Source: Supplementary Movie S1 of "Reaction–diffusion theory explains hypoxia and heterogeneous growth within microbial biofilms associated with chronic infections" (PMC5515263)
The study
The authors compare mathematical models of diffusion and consumption of nutrients with experimental data from several bacterial biofilms, grown in the laboratory or taken from patients, to examine substrate supply and growth inside them.

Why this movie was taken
It is a time-lapse of an experiment meant to visualise anabolic activity in a living biofilm. Pseudomonas aeruginosa PAO1 carrying plasmid pAB1, which encodes a stable GFP under the IPTG-inducible trc promoter, was grown for 5 days without inducer in a glass capillary under continuous flow of minimal medium at 23 °C. IPTG (1 mmol/l) was then added to the medium without interrupting the flow. Green is GFP, used as a report of local protein synthesis. The biofilm contains rounded cell clusters. Confocal microscopy, one panel; the grey side bands are not data. The printed clock (bottom right) runs from 0 to about 3 h, about 5 min per frame; that time zero is the moment of IPTG addition is likely but not stated. Scale bar 20 µm.

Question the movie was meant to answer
After the inducer is supplied, when and where in the biofilm is GFP expressed, and does expression differ between regions of a cell cluster?

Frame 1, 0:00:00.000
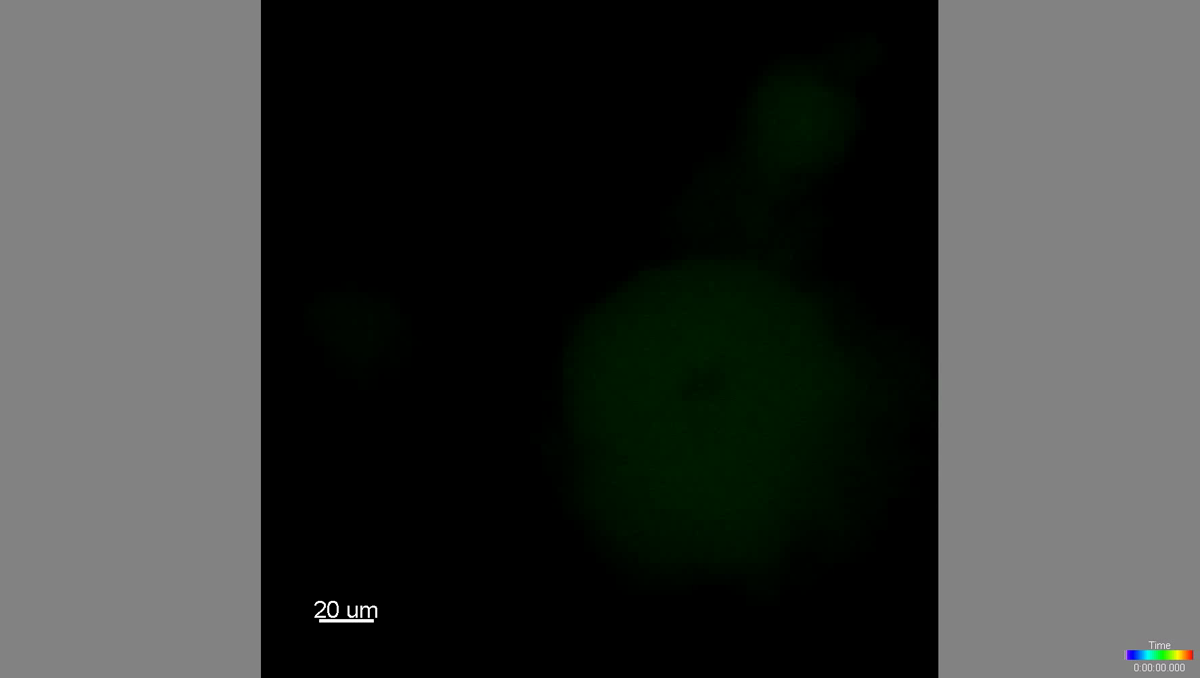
The bacteria here live in dense, matrix-bound clusters, the largest roughly 100 µm across, with a smaller neighbour of about 40 µm and a few fainter patches. PAO1 cells in such clusters get oxygen and carbon source from the flowing medium by diffusion. In other P. aeruginosa biofilms, the outer cells respire oxygen faster than it can diffuse inward, leaving the interior starved of it and slow-growing.

The experiment tests which cells can still make protein. IPTG should diffuse in, release LacI from the trc promoter and permit gfp transcription; a cell then needs energy, amino acids and ribosomes to translate it. GFP also needs molecular oxygen to mature its chromophore, so a dark cell could be inactive, anoxic or not yet reached by inducer. Because this GFP is stable, the signal accumulates and records past synthesis.

At clock zero the system looks uninduced. The large cluster gives only a weak, nearly even signal with no bright rim, probably promoter leakage built up over five days, plus some autofluorescence. A small dimmer spot near its centre may be a cell-poor cavity or cells with less GFP; this frame cannot distinguish them. The even baseline means that any later rim-to-centre difference would reflect the response to induction.

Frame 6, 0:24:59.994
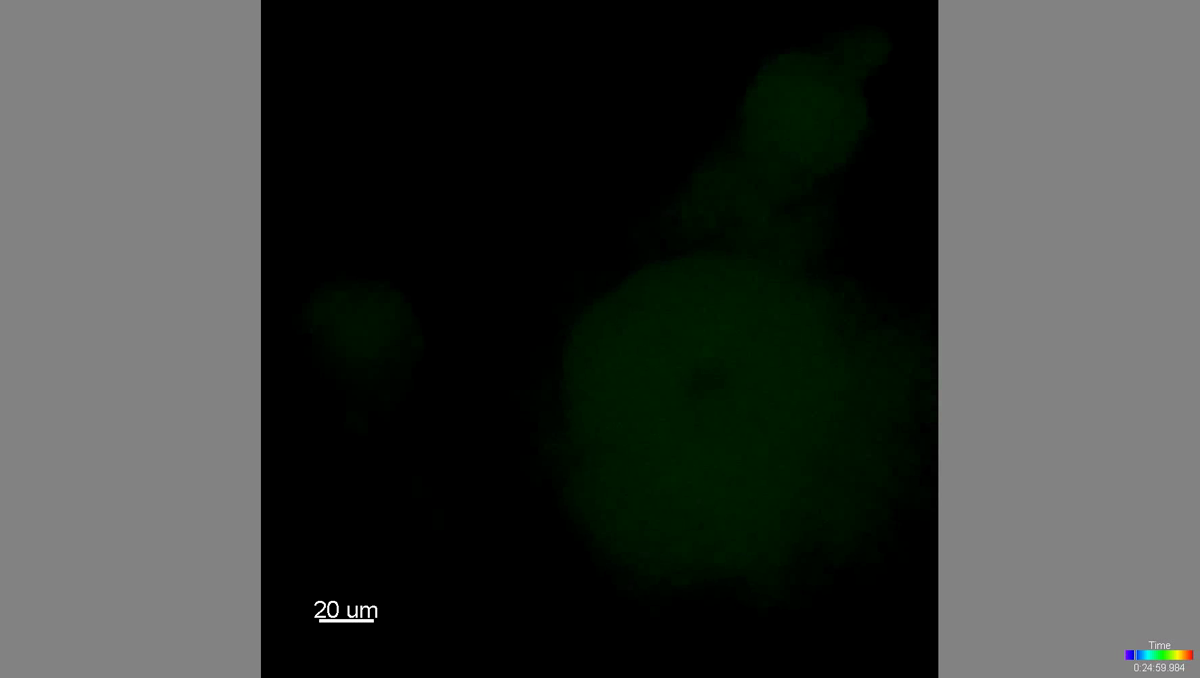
The cells in the thinner, more exposed parts of the biofilm are probably beginning to accumulate GFP, while the bulk of the large cluster stays near its baseline. Over 25 minutes the small clusters and the loose cells around the large one brighten gradually, and the upper small cluster becomes more evenly lit out to a clearer edge. The large cluster's interior hardly changes, its dim central spot persists, and no bright rim has formed.

Small, loose groups have short diffusion paths, so their cells are likely better supplied with oxygen and carbon source. IPTG penetration alone is an unlikely limit: a small solute should cross about 50 µm of biofilm within minutes. The slow start more likely reflects inducer delivery, transcription and translation at 23 °C, and chromophore maturation. The gain is slight, and a small focus drift could also sharpen these edges, so induction remains tentative; growth is not needed to explain the wider outlines.

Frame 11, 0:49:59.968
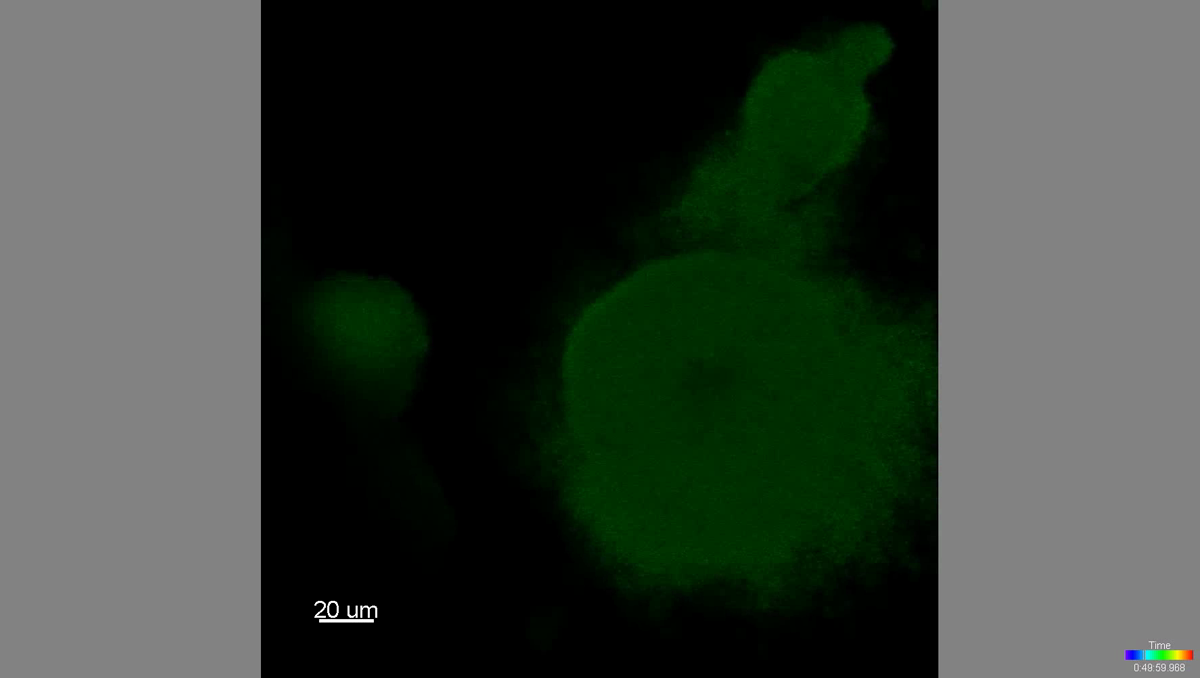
Induction is now convincing: cells throughout the biofilm are accumulating GFP, fastest where they lie close to the medium. The rise continues from frame to frame and steepens from about 30 minutes, as expected once many cells hold gfp mRNA and earlier-made protein is completing its chromophore. The small upper cluster, its side bud and the loose cells below it gain most, roughly tripling. The large cluster develops a faint brighter margin on its smooth upper-left side and a grainy, brighter fringe of loose cells on its opposite and lower sides.

The large cluster's interior brightens too, by about two-thirds, so inner cells may still be making some GFP with inducer that has already reached them. Light spilling in from brighter cells above or below the focal plane could give part of that gain. The emerging edge-to-centre difference fits better oxygen and carbon supply outside, but slower chromophore maturation inside remains possible. The central spot stays dim, which still fits either few cells or inactive ones.

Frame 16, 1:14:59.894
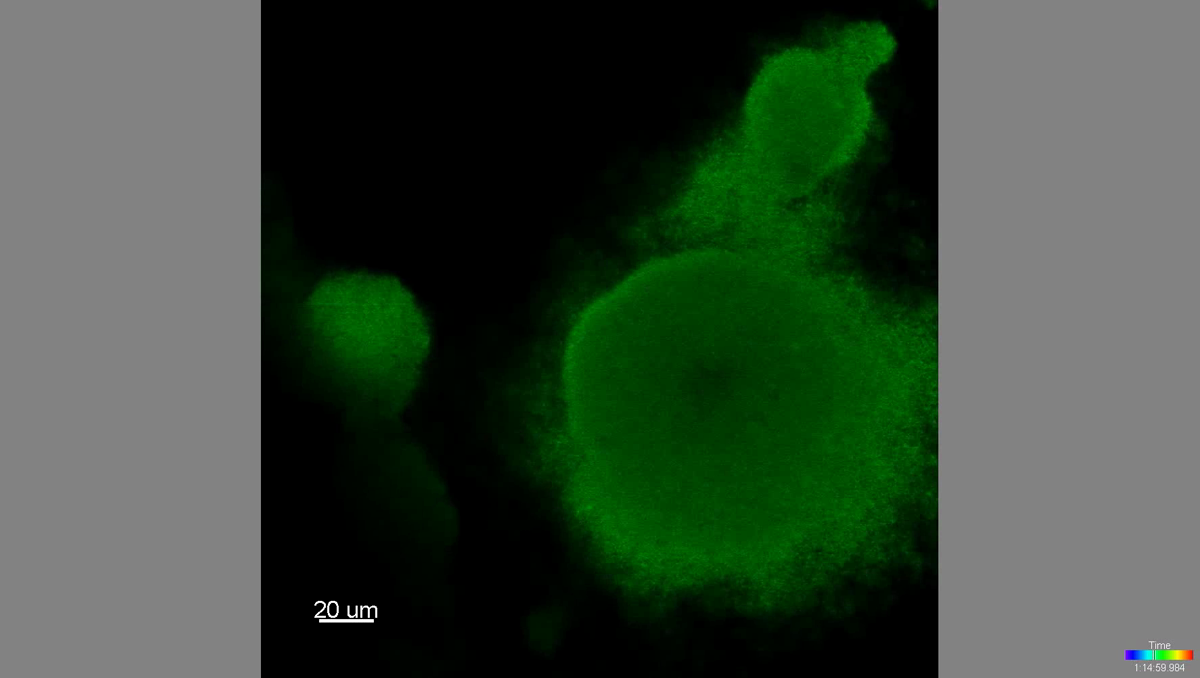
The GFP response has become clearly layered: well-supplied outer cells are adding protein faster than cells deeper in the clusters. The rise is steady over these 25 minutes, and the outlines barely move, so existing cells are filling with GFP rather than the cluster visibly growing. The large cluster now has a distinct bright margin, thin on its smooth side and broad among the loose cells opposite and below, with signal falling gradually inward.

The small upper cluster, almost uniform earlier, now has a core that lags behind its rim, its bud and the loose cells beneath it. A lag within only about 20 µm of the surface argues further against slow IPTG entry, and points to oxygen or carbon source being consumed on the way in. Because the baseline was even, optical loss in dense biofilm is an unlikely sole cause.

Deeper cells still brighten modestly, so they are probably slowed rather than silent, though out-of-focus light and oxygen-limited chromophore maturation remain possible. The central dim spot now sits within this broader gradient.

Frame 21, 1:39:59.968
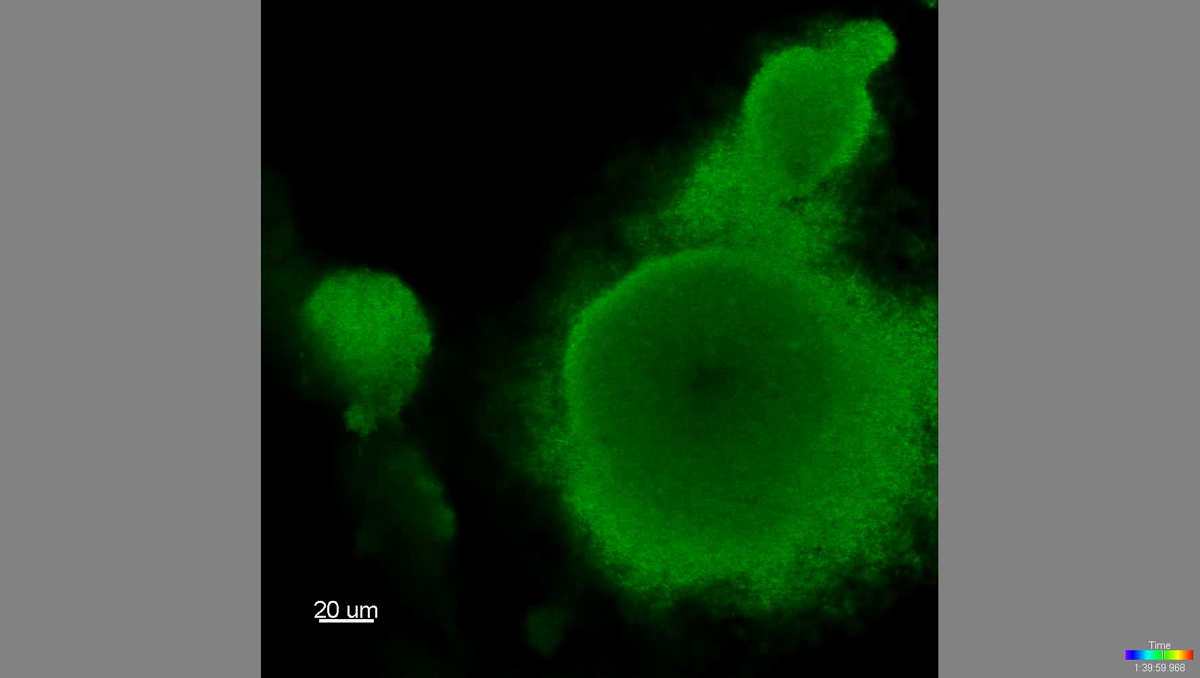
The outer cells keep making GFP while the interior of the large cluster almost stands still, so the contrast between layers sharpens mainly because the margin pulls ahead. Over these 25 minutes, the brightest gains are in the loose fringe, the cells bridging the two clusters, and the rim and bud of the small upper cluster, whose core still lags. Since this GFP is stable, a nearly flat interior means few new fluorescent molecules are being added there, not that old ones are being lost. Deep cells therefore now look closer to stalled than the earlier "slowed rather than silent", although immature, oxygen-starved GFP would look the same.

The brightest layer is about 12 µm thick on the smooth side but about twice that along the lower fringe and some three times that on the side opposite the smooth margin. Sparser cells there probably consume less oxygen per volume and let medium penetrate. The tag beneath the isolated cluster comes and goes, so it reflects focus or movement, not growth.

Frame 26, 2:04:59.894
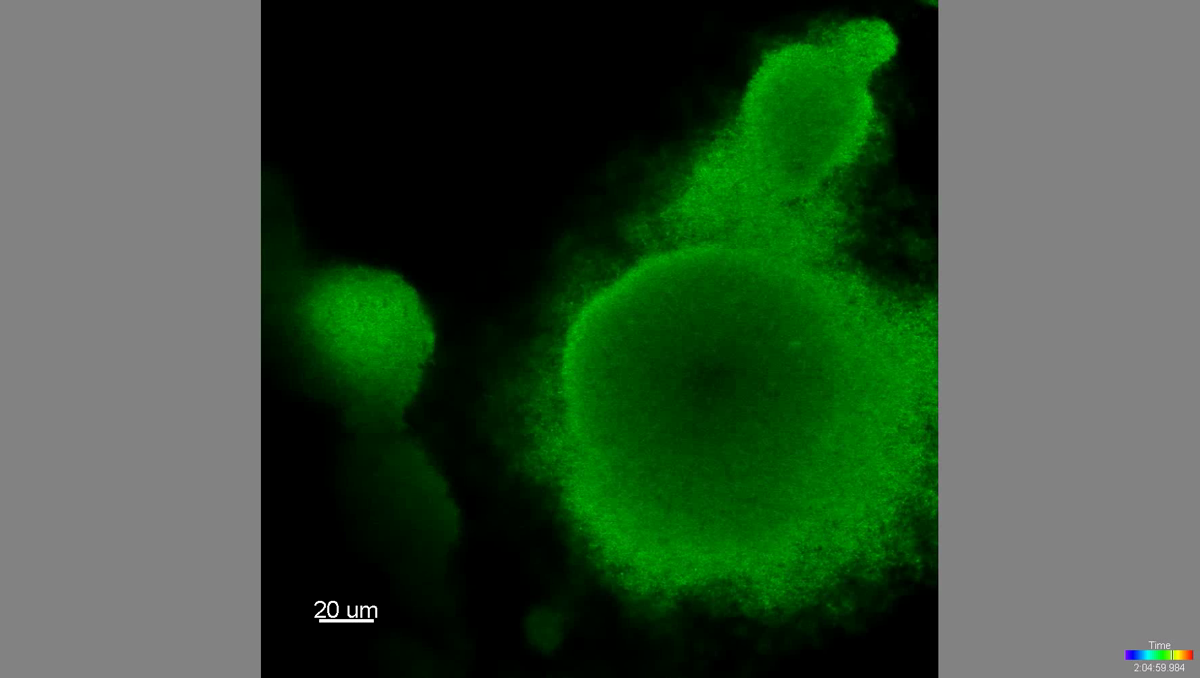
The outer cells go on adding GFP but more slowly than before, while those deep in the large cluster add little or none. Over these 25 minutes the smooth margin and loose fringe gain less than 20 per cent, against nearly 30 per cent in the previous 25 minutes. The rim and bud of the small upper cluster slow too, and its core still lags. The outer cells may be nearing a steady balance of synthesis and supply, but slight bleaching would also flatten the curve everywhere.

The bright layer intensifies without its inner boundary moving inward. Slowly penetrating IPTG should instead send an induction front toward the centre, so a standing boundary fits better a balance in which outer cells consume oxygen or carbon source as fast as it diffuses in. The movie cannot separate the two, and oxygen-starved, non-fluorescent GFP inside remains possible. The dim central spot increasingly blends into the gradient, but could still be cell-poor.

The isolated cluster and the patch below it change abruptly in the last 5 minutes, blurring together as the tag vanishes; this is too sudden for growth or GFP synthesis. The large cluster stays equally sharp, so local movement of that cluster is more likely than a focus shift of the whole field.

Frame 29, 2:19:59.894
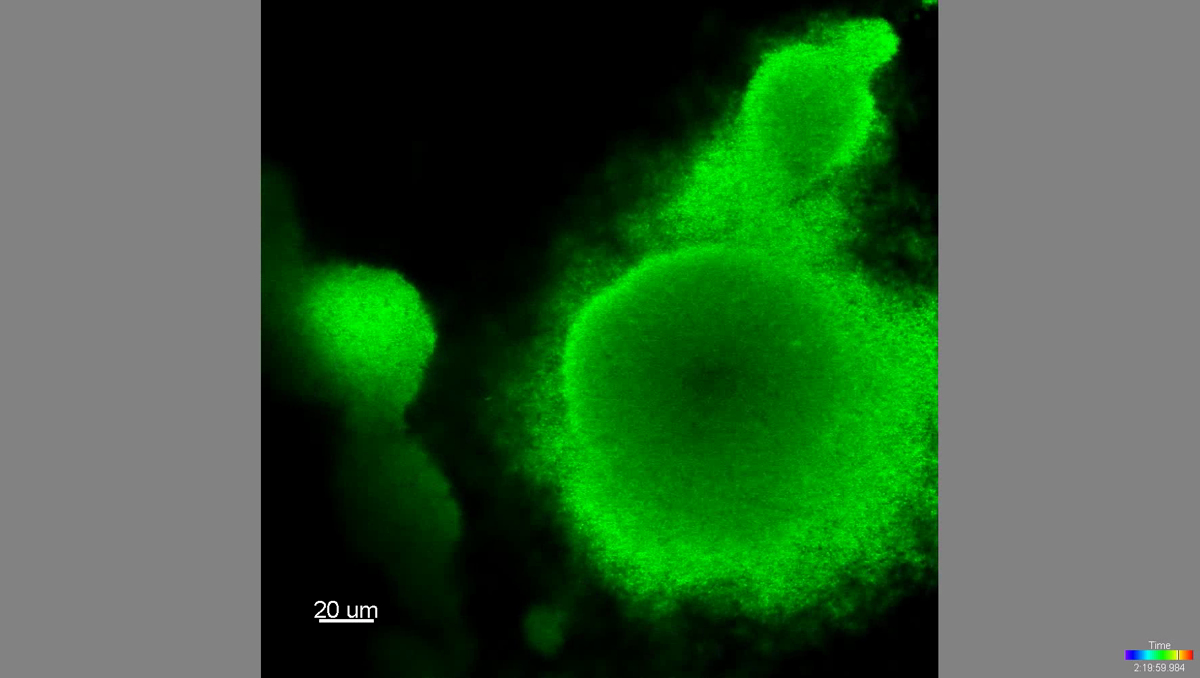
The biofilm keeps its layered pattern while its fluorescence rises abruptly everywhere at once, so this interval says little about new GFP synthesis. After a small gain in the first 5 minutes, the next 10 lift the smooth margin, the loose fringe, the bridging cells, the bud and the isolated cluster by about half in all. The large cluster's interior and even its central spot rise by the same proportion, although both had been nearly flat for more than half an hour.

Outer and deep cells differ in oxygen and carbon supply, so they are unlikely to speed up synthesis or maturation by the same factor at the same moment. A change in illumination or detection is the more likely cause. Oxygen newly reaching the deep cells should have raised the interior relative to the fringe, but the fringe stays about 1.8 times as bright as the interior. The interior gain is therefore no sign that stalled cells have restarted, and the bright layer still does not move inward.

The isolated cluster's tag reappears and then vanishes again, which supports movement rather than growth or cell loss.

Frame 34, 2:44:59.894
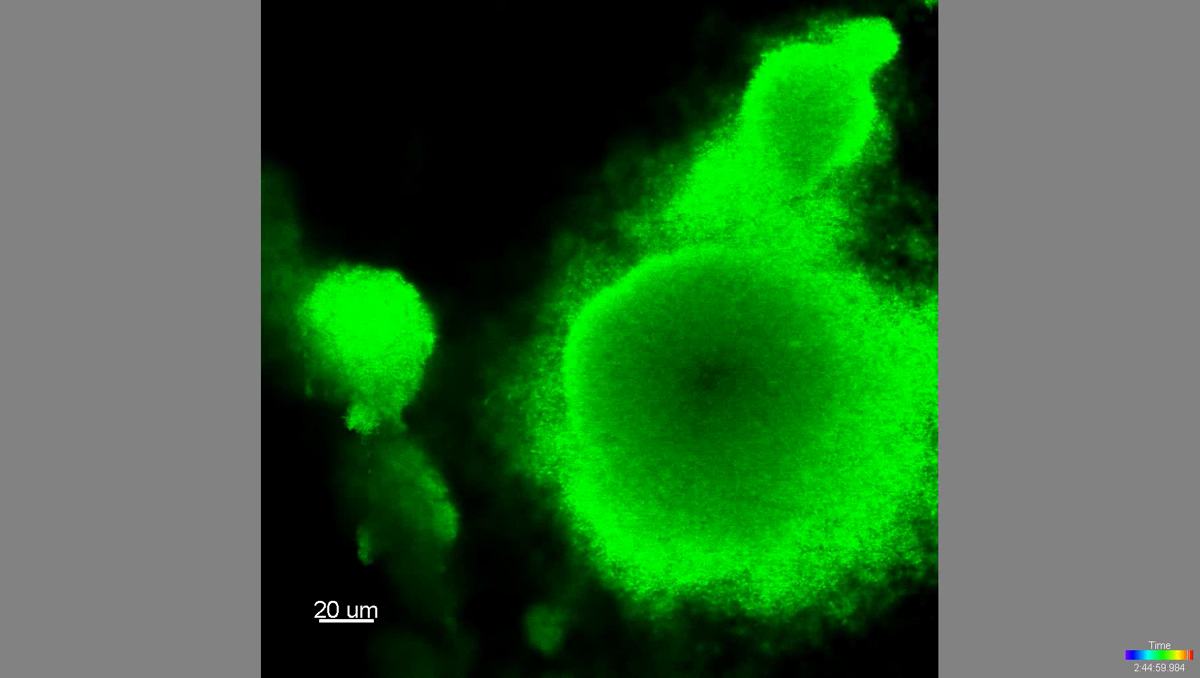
Nearly three hours in, the well-supplied outer cells still lead and the deep cells fall slightly further behind. Brightness climbs across the whole field until about 2:40 and then slips a little. Much of this rise is again shared by all regions, so it need not be synthesis. The change in proportion is more informative: the loose fringe gains about a fifth and the interior about a tenth, taking the fringe from 1.8 to 1.9 times the interior. That fits outer cells still adding GFP. The bud, the isolated cluster and the upper cluster's rim are near the top of the display range, which would hide further gain in them; the fringe is not.

The bright band looks wider along the large cluster's lower side because it is brighter, but its inner boundary has not moved. Cells partway in are therefore not catching up, as they should if oxygen, carbon source or inducer were now reaching them. The centre gains little, and the upper cluster's core still trails its rim.

The isolated cluster, of similar size, brightens without a dim core; its cells may be better supplied, or the section may graze its surface. Its tag and texture switch back and forth while the large cluster holds still, suggesting local movement.

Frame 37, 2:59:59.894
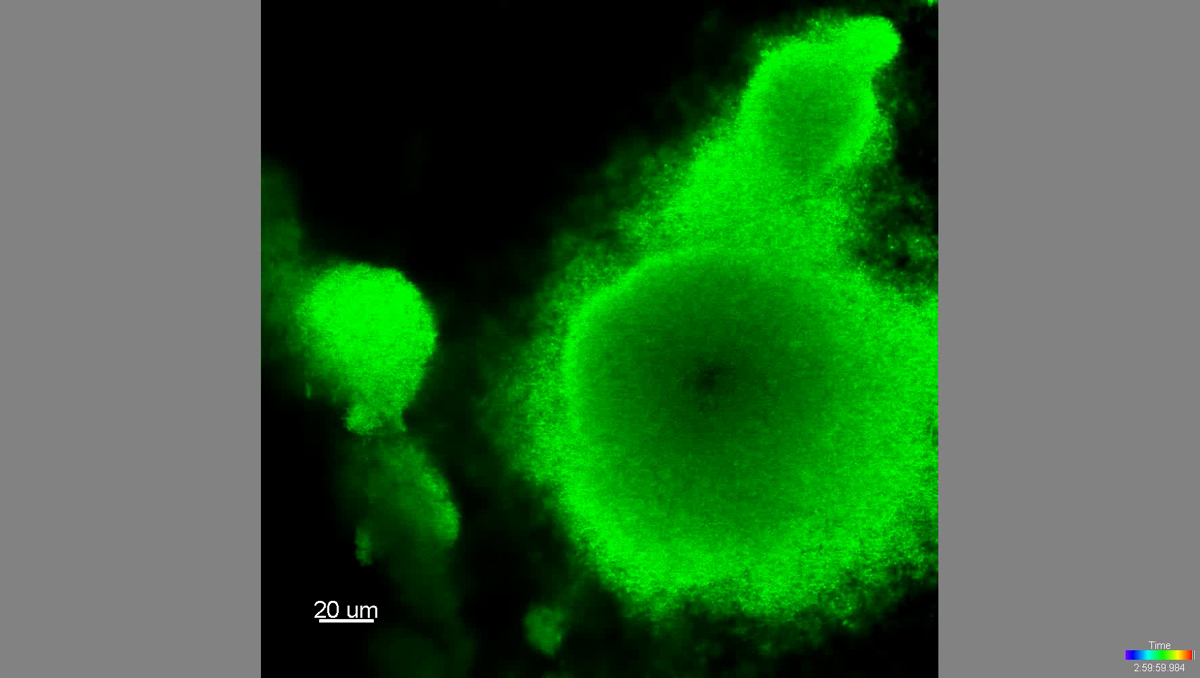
The layered response persists to the end of the movie, while brightness slips across the clusters. Over these 15 minutes the large cluster's interior and its loose fringe both dim by about a tenth, and the central spot by more. Stable GFP should not be lost this fast, so an optical or detection change, or some bleaching, is more likely than protein breakdown or a halt in synthesis. In the last 5 minutes faint outlying cells brighten while the cluster interiors darken and the spot sharpens; such opposite changes also point to a shift in focus or optics. The fringe remains about twice as bright as the interior, so the contrast between well-supplied and deep cells does not weaken.

The central spot was dim before induction and has never filled in. It has become darker relative to its surroundings, so it may be cell-poor as well as poorly supplied.

Over three hours, outer cells accumulated GFP first and most, with no front moving to the centre. That fits protein synthesis concentrated where oxygen and carbon source are replenished, though this reporter cannot tell inactive deep cells from cells holding GFP that lacks oxygen to mature.

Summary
P. aeruginosa in dense clusters depend on oxygen and carbon source diffusing in from the flowing medium. Outer cells consume these on the way, so inner cells can be starved (known from other biofilms). IPTG lifts LacI repression, but a fluorescent signal also needs translation and oxygen-dependent chromophore maturation. In drip-flow biofilms of the same strain and plasmid, induced GFP also lay mainly in a band next to the medium and air, and poor IPTG penetration was judged unlikely [PMC2998477].

At clock 0 the large cluster was dim and nearly even, with a darker central spot. By 0:25 small clusters and loose cells brightened slightly; by 0:50 induction was convincing and a faint margin appeared. From 1:15 to 1:40 outer cells pulled ahead, while the large cluster's interior levelled off and the small upper cluster's core lagged. By 2:05 the outer gain had slowed. Between 2:05 and 2:20 every region, even the central spot, brightened by about half; so proportional a step probably reflects illumination or detection. Brightness peaked near 2:40 and slipped by 3:00. The fringe nevertheless rose from 1.3 times the interior at 1:15 to about 1.8 at 2:05 and 2.0 at 3:00. No front reached the centre, and outlines moved out by only a few micrometres, so mostly existing cells filled with GFP. This fits supply-limited synthesis, but oxygen and carbon source were not measured.

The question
GFP becomes detectable tentatively by 0:25 and convincingly by 0:50, if clock 0 is IPTG addition. It accumulates most in the margin, loose fringe, bridging cells and small clusters, and least deep in the large cluster. Expression signal therefore does differ within a cluster: the frames at 1:40 and 2:05, before the field-wide step, show this best against the nearly even baseline at 0:00. The movie answers when and where fluorescence appears clearly, but where protein is synthesised only partly. Inner cells could be inactive, hold immature GFP or, less likely, lack inducer. Out-of-focus light, optical loss and display saturation in the brightest small clusters limit any measure of layer thickness, and brightness after 2:05 is not a reliable measure of synthesis rate.

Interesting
First, the large cluster's brightest layer is about 12 µm thick on its smooth side and two to three times broader through the loose fringe. Looser packing may let medium penetrate, or flow may supply one side better. The asymmetry is clear, its cause uncertain. Mapping oxygen with microsensors, counterstaining all cells and reversing the flow would test this.

Second, the central spot is dark before induction and never fills in, and it ends darker relative to its surroundings than it began. It may be a cell-poor cavity, perhaps from local death or dispersal, rather than only inactive cells. I am confident it persists, but not what it is. A constitutive or DNA stain, a dead-cell stain and z-stacks would distinguish these.

Third, the isolated cluster lacks the dim core seen in the similarly sized upper cluster. It could be better supplied, or the section may graze its surface; I have low confidence in a biological difference. Z-stacks would settle the geometry, and an oxygen-independent fluorescent reporter or labelled amino-acid uptake would compare synthesis in both cores.

